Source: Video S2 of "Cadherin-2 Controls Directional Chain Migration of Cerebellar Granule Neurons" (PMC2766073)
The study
The authors film granule cells in the cerebellum of living, anaesthetised zebrafish embryos mounted in agarose, and test what the adhesion molecule Cadherin-2 does in their behaviour by comparing wild-type with cadherin-2 mutant (parachute) embryos.

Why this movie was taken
It is the wild-type reference to which mutant embryos are compared. The embryo is from the stable gata1:GFP line (strain 781), untreated and with normal Cadherin-2. GFP, shown here as white on black, marks migrating and differentiating granule cells because of where the transgene inserted; the line also labels developing red blood cells. Single panel, confocal time-lapse, dorsal view, anterior to the left, with both halves of the cerebellum in view. Dotted line: midbrain-hindbrain boundary (MHB). Solid lines: upper rhombic lip (URL), the zone where granule cells originate. The printed clock gives embryo age, from 48 to 86 hours post fertilization (hpf). Frame interval and scale are not stated.

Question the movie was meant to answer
Where do GFP-labelled granule cells go in a wild-type cerebellum over this period, and how does their arrangement change?

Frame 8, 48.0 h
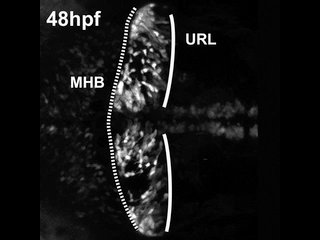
The cerebellum here is a pair of wing-like halves meeting at the midline, and the GFP-positive cells are granule neurons on their way from birthplace to final position. Granule progenitors arise in the upper rhombic lip at the posterior edge and leave that germinal zone; in companion wild-type movies of this study, traced cells head both forward, toward the midbrain-hindbrain boundary, and laterally, away from the midline. Cadherin-2, a calcium-dependent homophilic adhesion molecule linked to actin through catenins, could let such cells grip and steer by one another. This normal embryo sets the routes and groupings against which mutants will be judged.

At 48 hpf migration is probably already well under way, since labelled cells span the territory from near the lip to the boundary, where they stop sharply. Many cells are elongated, some with thin processes and often aligned obliquely between lip and boundary, as expected of migrating neurons, though one frame cannot show direction. The population is not yet compact: denser groups lie near the midline and at the lateral ends, with looser cells and unlabelled gaps between, and the midline itself is nearly free of label. The fainter paired hindbrain columns and scattered midbrain cells lie outside this population; their identity is uncertain.

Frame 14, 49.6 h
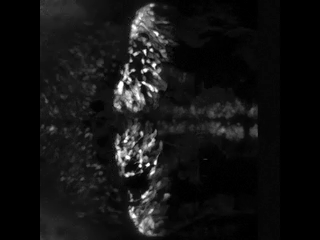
The granule cells have not visibly moved: the same somata, thin processes and unlabelled gaps can be matched one for one in both halves of the cerebellum. This probably does not mean migration has paused. The opening time point seems to have been held on screen for annotation, so little or no embryo time may have passed despite the nominal 1.6 h, and no speed or direction can be read yet.

With the guide lines gone, the anterior limit of the granule cell population proves to be real, with labelled cells ending abruptly at the midbrain-hindbrain boundary. The posterior margin is more ragged: dim, elongated cells and fine processes reach into the lip itself, most clearly in the lateral cerebellum. These dimmer cells could be recent leavers that have accumulated little GFP, which would fit an origin in the lip, but they could equally lie deeper in the tissue.

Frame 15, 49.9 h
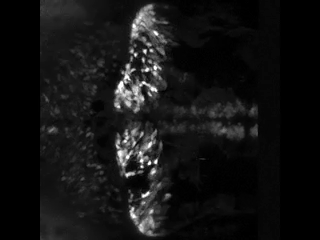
The granule cells are now visibly active, but as individuals: somata change shape and nudge past neighbours while both halves of the cerebellum keep their outline. In the cluster beside the midline, a stout cell at the anterior edge tapers and merges visually with its neighbours. In the opposite half, the anterior cells become brighter and harder to separate, and a bright stretch among obliquely aligned cells farther back has shifted slightly forward and laterally. Faint midbrain cells stay in register, so whole-embryo drift does not explain this.

Many spindle-shaped cells and their processes nevertheless remain in place. Such uneven progress fits neurons that extend a leading process and then advance the soma in steps, as known from other migrating neurons, although cells crossing in depth could mimic some of these changes. The displacements are under about a cell length and share no clear direction, so neither net migration nor tighter clustering is established. The MHB edge still holds, and the midline remains nearly free of label.

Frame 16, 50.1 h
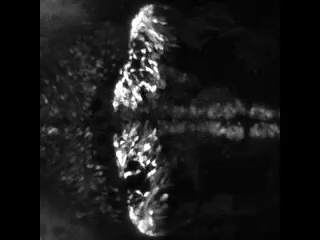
The granule cells are reshaping within their groups, and those nearest the midline have crept slightly forward. In both halves, the medial cells' anterior margin sits a fraction of a cell length farther anterior, while many midbrain cells and the hindbrain columns hold position. The posterior margin moves slightly the same way, so tissue remodelling could contribute as well as migration.

Individual cells change more. Beside the midline, a slender, oblique cell in the posterior part of one half has given way to a compact, bright soma at almost the same place. That would fit a soma drawing up into its leading process or a cell rounding up, though a neighbour rising into view could mimic it. In the opposite half, an arc of cells thickens into a nearly continuous string, perhaps through closer contact. Widespread brightening exaggerates this merging, and is probably too rapid to be new GFP alone. The midline gap and lateral unlabelled spaces persist, so stable clustering is not yet established.

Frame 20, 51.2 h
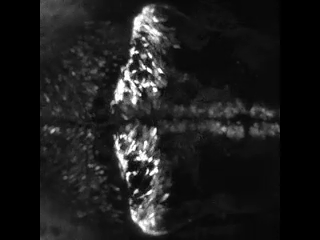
The granule cells are rearranging into bands along the midbrain-hindbrain boundary and around the unlabelled spaces, and some now show a direction of travel. In one half, a spindle-shaped soma in the looser lateral territory moves about one soma diameter away from the midline, and more of its traceable neighbours shift laterally than medially, so this looks like migration rather than random jostling. In the same half, the broad medial cluster resolves into two oblique strands, one along the boundary, and a cell at the anteromedial tip gradually puts out a thin extension toward the midline, perhaps a leading process exploring the boundary.

In the opposite half, the rounded soma noted at 50.1 h elongates again, which favours a reversible shape cycle, as in stepwise migration, over lasting rounding. The thickened arc also loosens into separate cells, so any closer contact there was temporary. Exchange of contacts is what migrating cells with adjustable, cadherin-type adhesion would be expected to show, though adhesion itself is not visible here.

Dim cells now encroach on the midline gap in one half; they may be arriving, accumulating GFP or rising into view. No labelled cells clearly cross the boundary.

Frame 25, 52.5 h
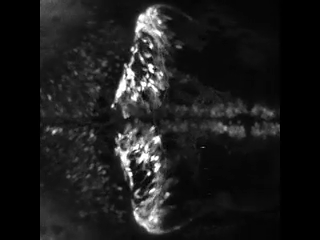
The granule cells beside the midline are lining up along the midbrain-hindbrain boundary, while cells farther out keep travelling laterally. In one half, a blunt, lumpy anterior group narrows gradually into a smooth, tapering band behind the medial extension noted earlier, which now ends in a compact bright tip. The whole preparation has slipped slightly posteriorly, midbrain cells included, yet this tip has barely shifted, so it has probably advanced slightly relative to the tissue. In the lateral part of the same half, the spindle-shaped soma followed at 51.2 h moves almost two more soma diameters away from the midline, and it resists the posterior slip, so its path relative to the midbrain is forward and lateral. Cells crawling along one another could explain this; Cadherin-2 contacts could help, but are not visible.

Behind the band, the remaining cells sit in a separate posterior group, leaving a clearer unlabelled space in both halves. Sorting into boundary and posterior populations, rather than uniform clustering, fits this best.

From both lateral ends, fine curved processes that were faint before become clearer posteriorly. They may be axons growing toward the hindbrain, or existing fibres filling with GFP. Dim cells still border the midline, but no soma clearly crosses it.

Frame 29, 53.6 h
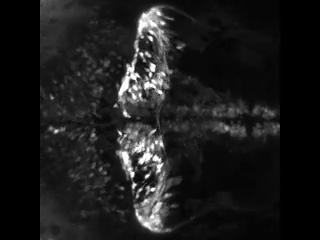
The two halves of the cerebellum are now joined by a thin labelled strand that crosses the midline along the posterior margin, barely traceable at first and strengthening steadily while the midline somata stay apart. It runs into fine fibres along the posterior edge of each half, which suggests commissural axons thickening or filling with GFP. A bright fold of the lip coming into focus could look similar, and no growing tip is visible.

Along the midbrain-hindbrain boundary, the band's medial end rounds off and separates from the bright tip. The tip stays roughly in register with the slipping midbrain, so the advance I inferred at 52.5 h does not continue, and the tip may be a separate cell that lost contact. In the opposite half, the boundary cells consolidate into a compact block while medial neighbours dim, consistent with continued sorting.

Pointed cells now flank the midline, and its dim borders have become fuller and more even, perhaps through arrivals or GFP accumulation. No soma clearly crosses.

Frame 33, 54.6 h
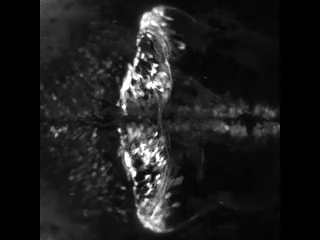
The granule cell population is probably wiring its two halves together while cells beside the midline start to leave it. Along the posterior margin, the strand across the midline now resolves into more than one fine fibre, continuous with parallel fibres sweeping in from each lateral cerebellum. Separate filaments favour a growing commissural axon bundle over the lip fold I considered earlier, though brightening of existing axons could contribute. In zebrafish, granule cell axons branch to both sides as parallel fibres [PMC4599943], but the parent cells cannot be traced here.

In the half with the boundary band, the pointed cell beside the midline becomes a compact soma and then moves about one soma diameter laterally, toward the band, leaving a thin, beaded process behind it. This looks like a soma drawn forward into a leading process, as in stepwise neuronal migration, with the rear trailing at the midline. The small bright tip noted earlier stays beside the band. In the opposite half, the two pointed midline cells round up; the anterior one edges slightly toward the midline, but neither crosses. Dim cells behind them brighten and become more distinct, consistent with arrival or GFP accumulation.

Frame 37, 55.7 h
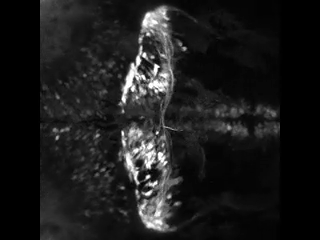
A granule cell beside the midline is migrating laterally along the midbrain-hindbrain boundary. The compact soma that began to move at 54.6 h travels nearly two more soma diameters away from the midline in about an hour and merges into the end of the boundary band, so the band grows by a cell joining it. A small bright remnant of its trailing process stays behind near the midline. The neighbouring band may serve as a track, and Cadherin-2 contacts could provide grip, but neither is visible. In the opposite half, the anterior midline cell elongates along the boundary and points away from the midline, lining up with its neighbours. Faint label remains near the midline, but no bright soma crosses.

The axons linking the two halves of the cerebellum are also becoming a more substantial tract. Fine fibres along the posterior margin sharpen gradually in both halves and converge on a brighter midline bundle, most clearly on one side. Added axons bundling with existing ones would explain this, although GFP filling could contribute. A bright line joining the bundle near the midline appears abruptly at the end, too suddenly for a new axon branch; a circulating red blood cell, which this line also labels, is more likely.

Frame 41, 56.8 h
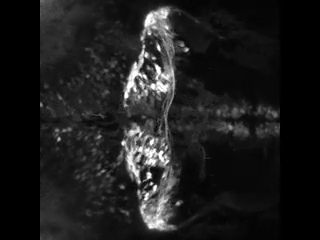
The granule cells flanking the midline are moving away from it along the boundary in both halves. In the half where the anterior midline cell had stretched along the boundary, a rounded soma now lies about two soma diameters farther from the midline and its former place empties; this is probably the same soma pulled into its leading process, although it merges briefly with a neighbour. In the other half, the soma that joined the boundary band shifts slightly farther laterally. Such mirrored, outward movement fits directed migration better than random exchange. No bright soma crosses the midline.

The axons linking the two halves are reorganising into several bundles. Around the midline, the tract gradually opens into separate fibres, and a thinner anterior branch becomes clear, ending in a frayed tuft beside the medial granule cells of one half. Axons growing or defasciculating could produce this, as could fibres filling with GFP or coming into focus. The abrupt line noted at 55.7 h vanished almost immediately, supporting a passing object rather than an axon.

Near that tuft, oblique, streak-like granule cells become rounder and more distinct, packing into a medial cluster with a sharper lateral edge and a wider unlabelled gap beyond it. This looks like early clustering, though rounding may prove reversible.

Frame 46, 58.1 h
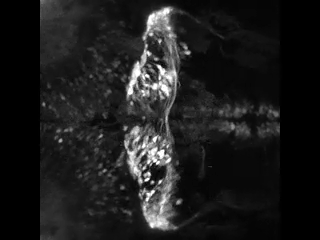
The granule cell population keeps its two-part arrangement while single cells cross the space between the parts. In the half with the clearer medial cluster, a spindle-shaped soma leaves the edge of the posterior fibres and moves about one and a half soma diameters forward and laterally into the unlabelled gap, against the slight posterior slip of the tissue. This is the route expected of a cell travelling from the lip side toward the lateral boundary. Cells nearest the midline look oblique and streaky again, whereas those at the cluster's posterolateral edge stay bright, rounded and tightly packed. The gap beside them narrows as label fills its anterior side, so the widening I read as early clustering at 56.8 h was partly reversible.

At that cluster's anteromedial corner, a small labelled body gradually separates and sits closer to the midline without crossing it. It could be a migrating soma, a detached process or debris. In the opposite half, cells and processes curve around a dark space near the medial group.

The fine fibres beside the commissure persist, favouring real axons over a focus effect, but they do not clearly extend. From one lateral cerebellum, the curved process toward the hindbrain becomes traceable farther out, as an axon growing or filling with GFP would.

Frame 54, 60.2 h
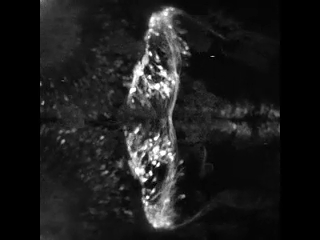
The granule cells are separating into boundary and posterior groups, leaving the medial core sparser, and at least one is seen travelling from one territory to the other. In the half with the posterior medial cluster, the spindle-shaped soma that entered the unlabelled gap by 58.1 h advances almost two more soma diameters forward and laterally, then slows beside the small cells near the midbrain-hindbrain boundary. Slowing on arrival fits a cell meeting a stopping zone or gaining contacts there. Nearby cells do not all move alike, so the population is no longer shifting as a sheet.

In the same half, oblique, streaky cells near the midline gradually thin out and dim, while compact, bright somata stand out behind them and more label gathers laterally along the boundary. Cells moving toward these two sites would explain this, although some may have sunk out of focus. The medial border is now looser, and no bright soma clearly crosses, so clustering here is not a simple convergence on the midline.

The commissure strengthens into a smoother tract, and fine fibres now run from the opposite half's medial cells toward it. This suggests granule cell axons joining the bundle, though their direction of growth is not visible. Small elongated cells just behind the posterior fibres in both lateral regions stay put for hours, so they are not circulating blood cells; they could be lip-derived.

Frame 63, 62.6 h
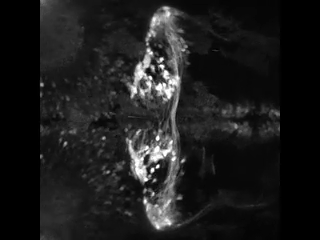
The granule cells are consolidating into somata-rich groups while the region facing the midline becomes a zone of fibres. In the half with the sparser medial core, bright somata gather into a compact band across the posterior cluster, and the boundary cells merge into a smoother strip. Between these groups and the midline, the streaky cells gradually thin into fine processes that fan toward the commissure. Somata shifting away while leaving axons behind would explain this, although cells sinking out of focus would also thin the medial core. One bright soma stays behind, so the change is uneven.

Several fine strands now cross the midline just anterior to the main tract, sharpening gradually and persisting, which supports added commissural axons. In the opposite half, cells close around the dark space as a ring and pack more tightly beside the tract; adhesion could help hold them there.

The lateral process toward the hindbrain can now be followed farther, through axon growth or GFP filling. No soma clearly crosses the midline.

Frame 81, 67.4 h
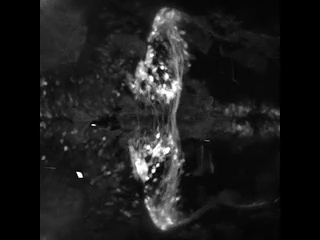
The granule cell population is building a broader commissure, adding axons anterior to the original bundle. Fibres first crossed only beside the posterior tract; then, by about 65.5 h, a separate strand also spans the midline far forward, with a wide, nearly empty interval behind it. By the end, a ladder of roughly parallel fibres links the two medial cell groups. Axons therefore do not simply add from back to front; cells at different depths of the cerebellum probably send crossing axons independently, rather than all following the first tract. Persistence favours real axons over unravelling of the tract, though GFP filling of existing fibres remains possible. In zebrafish, granule cells of the rostromedial lobes form such parallel fibres [PMC4599943].

The somata keep consolidating behind them. In one half, boundary cells gather into a compact lateral block as the strip's medial arm fades. In the other, the posterior medial cells fuse visually into a dense mass beside the tract. Adhesion could hold these groups together, but is not visible. The bright soma left near the midline stays put, so clustering remains uneven.

The lateral process toward the hindbrain becomes traceable farther, mostly late in the interval, as an axon growing or filling with GFP would. In zebrafish, caudolateral granule cells send axons to the dorsal hindbrain [PMC4599943]. No soma clearly crosses the midline.

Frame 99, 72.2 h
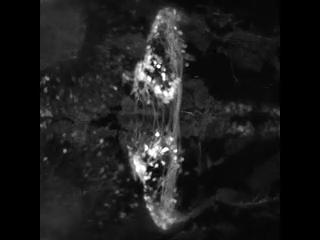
The granule cells are now mostly elaborating processes while their somata hold position, as expected of neurons moving from migration to differentiation. In the half with the ring, the blurred anteromedial border opens gradually, mainly after about 69 h, into a fan of tapering processes directed toward the midline. Axons growing or separating from neighbours would explain this; retreating somata that trail them are possible, and a shift in focus could add clarity. The anterior commissural strands persist and become easier to follow, and the main tract straightens, perhaps under tension as the tissue changes shape.

In the same half, the dense posterior mass I described at 67.4 h resolves into distinct somata curving around a darker core, so its cells are closely grouped rather than merged. In the opposite half, the lateral boundary block stays compact while fine fibres fray from its medial side. The bright soma near the midline remains in place, arguing against continued convergence there. The hindbrain-directed process shows no clear extension.

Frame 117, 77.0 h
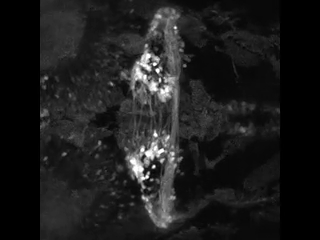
The granule cells are reinforcing the front of their commissure while most somata stay in their groups. The foremost crossing strand, already present at 67.4 h, becomes roughly twice as distinct and can now be followed from the anterior fan of tapering processes across the midline. Axons added beside earlier ones would explain this and favours axon growth over retreating somata for the fan, although GFP filling could contribute and no growth cone is visible.

Laterally, the posterior fibres draw into a denser, more sharply bordered tract, as bundling axons would, while labelled cells around them become sparser. Most somata that can be followed there hold their distance from the midline, so a stream into the medial groups is unlikely to explain the loss; falling GFP or cells sinking out of focus fit better. The cerebellum as a whole shifts slightly forward against the midbrain and hindbrain, carrying its cells.

In the half with the ring, somata crowd into part of the dark core, making a more continuous oblique cluster. In the opposite half, the lateral block resolves into separate cells, so it is a close grouping rather than a fused mass. The bright soma near the midline stays put.

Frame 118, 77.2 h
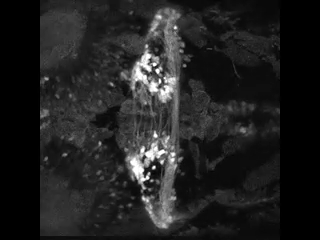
The granule cells have held their arrangement over this short interval. Somata match one for one in both halves, including the bright cell beside the midline and the loose cells along the posterior tract, so nothing indicates that cells moved between groups. Somata in the ring-side cluster and the opposite lateral block look brighter and more merged. However, the surrounding tissue changes in brightness and texture at the same moment and the image border shifts, so a refocus or restart of imaging explains this better than tighter adhesion or a burst of GFP.

The commissural strands keep their positions and spacing from the main tract to the front of the cerebellum, some slightly crisper. Their persistence through this imaging change supports real axons spanning the midline rather than a focus effect. Growth is probably continuing too slowly to register here, and brightness changes across this step should not be read as differentiation.

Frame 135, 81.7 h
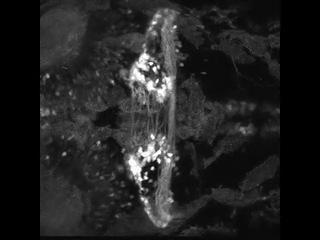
The granule cells now behave as a largely settled population, refining their axons while their somata stay grouped. In the half with the ring, the anteromedial fan gradually resolves into separate filaments, and the foremost strands can be followed more continuously across the midline. Maturing or newly added axons would explain this, though GFP filling or focus could help; no growing tip is visible.

The whole labelled cerebellum creeps forward by about half a soma diameter, the cells along the midbrain-hindbrain boundary as well as the posterior tract and the loose cells beside it, while midbrain cells and hindbrain columns barely move. Tissue growth or bending at the boundary could slide the cerebellum against its neighbours, carrying its cells along rather than having them migrate; any narrowing from front to back is slight.

Somata in the ring-side half form a more continuous arc around their dark core, but in the opposite half most can be matched individually. The bright soma near the midline moves only with this drift, and none crosses.

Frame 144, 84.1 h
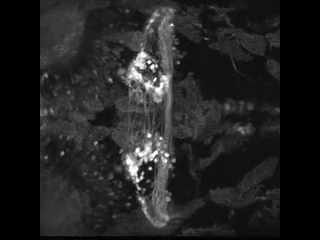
The granule cells hold their groups but become rounder, as neurons settling at their final positions would. The bright soma beside the midline changes from a tapered, oblique body to a compact sphere early in the interval and stays that way. Several somata in its cluster, in the ring's dark core and along the posterior tract also look rounder by the end. Loss of a leading process could explain this, although swelling of stressed cells or softer focus could look similar, and earlier rounding proved reversible.

The two main clusters dim slightly, so more somata can be told apart. Bleaching or a focal change is more likely than GFP shutdown.

Commissural strands keep their number and spacing, which points to maintained axons rather than visible growth. Midbrain cells and hindbrain columns now shift forward too, the cerebellum only a little farther than they do, so this is mainly drift of the embryo rather than movement of the granule cells. No soma crosses the midline.

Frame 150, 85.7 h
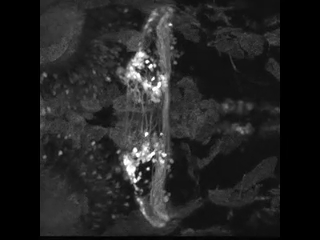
A few granule cells near the midline are still motile while the rest of the population holds its groups. A small, bright soma beside the posterior tract moves toward the midline by up to about a cell length, slowly at first and mostly after 84.7 h. It also shifts backward toward the tract relative to its neighbours, so the slight forward drift of the tissue does not explain this. It may be crawling along commissural axons, or being pulled by its own process, but no leading process is resolved and it does not cross the midline.

The larger soma nearby, which I described as settling into a compact sphere at 84.1 h, becomes angular and tapered again from about 84.9 h. Its rounding was therefore reversible, which weakens it as a sign of final settling.

The commissural strands and main tract keep their arrangement, and the two clusters stay apart, consistent with maintained wiring and stable grouping rather than continued mass migration.

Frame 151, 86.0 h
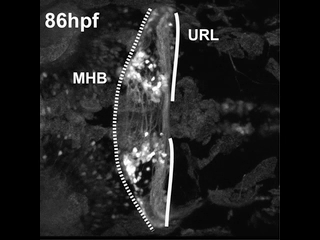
The granule cells have not visibly moved: somata, including the small one that had been nearing the midline, match one for one, and the commissural fibres keep their positions. The final time point appears to be held for annotation, with a slight general dimming, so this does not show that motility has ended.

The guide lines place the settled system between its birthplace and its barrier. The two main clusters now lie in the medial part of each half, their anterior cells still held behind the midbrain-hindbrain boundary, while the commissural tract runs just in front of the upper rhombic lip, where only sparse, small labelled cells remain.

Compared with 48 hpf, a loose, widespread population has become two separate clusters joined by axons. Directed migration with selective adhesion, probably involving Cadherin-2, could produce this pattern, but only comparison with mutants can test that role.

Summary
Granule cells arise in the upper rhombic lip, and in companion wild-type movies of this study traced cells head forward and laterally toward the midbrain-hindbrain boundary. At 48 hpf, labelled cells are already spread loosely across both cerebellar halves. From about 50 to 57 h, traceable somata shift predominantly away from the midline: a lateral cell travels about four soma diameters in about 3 h, and cells flanking the midline slide outward along the boundary in both halves, one visibly leaving a trailing process. By about 52 h cells line the boundary and form separate posterior groups. From 57 to 60 h another soma crosses the unlabelled space forward and laterally. From about 53.6 h, probable granule cell axons join the halves along the posterior margin. By 60-63 h the region facing the midline thins to fibres while somata gather behind it. Strands form a ladder across the midline by about 67 h, including one far forward, and strengthen to 77 h. By then, each half has a medial cluster, and labelled somata have become sparse laterally. The clusters then largely persist to 86 h, with local movements. Cadherin-based contacts could allow both neighbour exchange and grouping, but no adhesion is visible and this wild-type movie cannot test it.

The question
The movie answers most of this. A loose population reaching from the midline region to the lateral ends (48 h) becomes two separate clusters, one in the medial part of each half, between the boundary and the posterior tract (77 and 86 h). Intermediate frames show boundary and posterior groups (52.5 h) and uneven compaction (58.1 h). Directed travel is clearest before about 57 h and is lateral or anterolateral; it then becomes mixed and small. Somata are not seen to cross the boundary or midline. Departure from the lip itself is not followed, much migration probably preceded 48 h, and late lateral thinning is not matched by cells streaming medially, so GFP loss or movement in depth may contribute. In the companion mutant movie cells stay near the lip and form a cluster there, so the forward spread and placement seen here are what is lost.

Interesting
1. Commissural strands do not simply add from back to front: the posterior tract comes first (53.6 h), but a far-forward strand crosses by about 65.5 h, before the space behind it fills (after 68 h). Separate groups of cells may cross independently as they mature. I am fairly confident of the order of appearance, less of active growth, because fibres could be filling with GFP. Sparse membrane labelling and photoconversion of single cells would reveal parentage and growth cones.

2. The soma-poor zone at the midline widens although axons cross it (48 versus 77 h). Some somata are seen migrating laterally from the midline (54-57 h), so departure explains at least part; whether they are repelled there or attracted laterally is unknown, and tissue growth may add. Tracking nuclei against ubiquitously labelled tissue, then disturbing midline cues, would separate these.

3. Somata round up and elongate again, even late (50-51 h; 84-86 h). In the midline cell at 54-56 h, rounding accompanies forward movement of the soma, which supports stepwise migration; elsewhere depth or contact changes could mimic it. Fast 3D imaging with membrane, centrosome and tagged Cadherin-2 labels would test it.

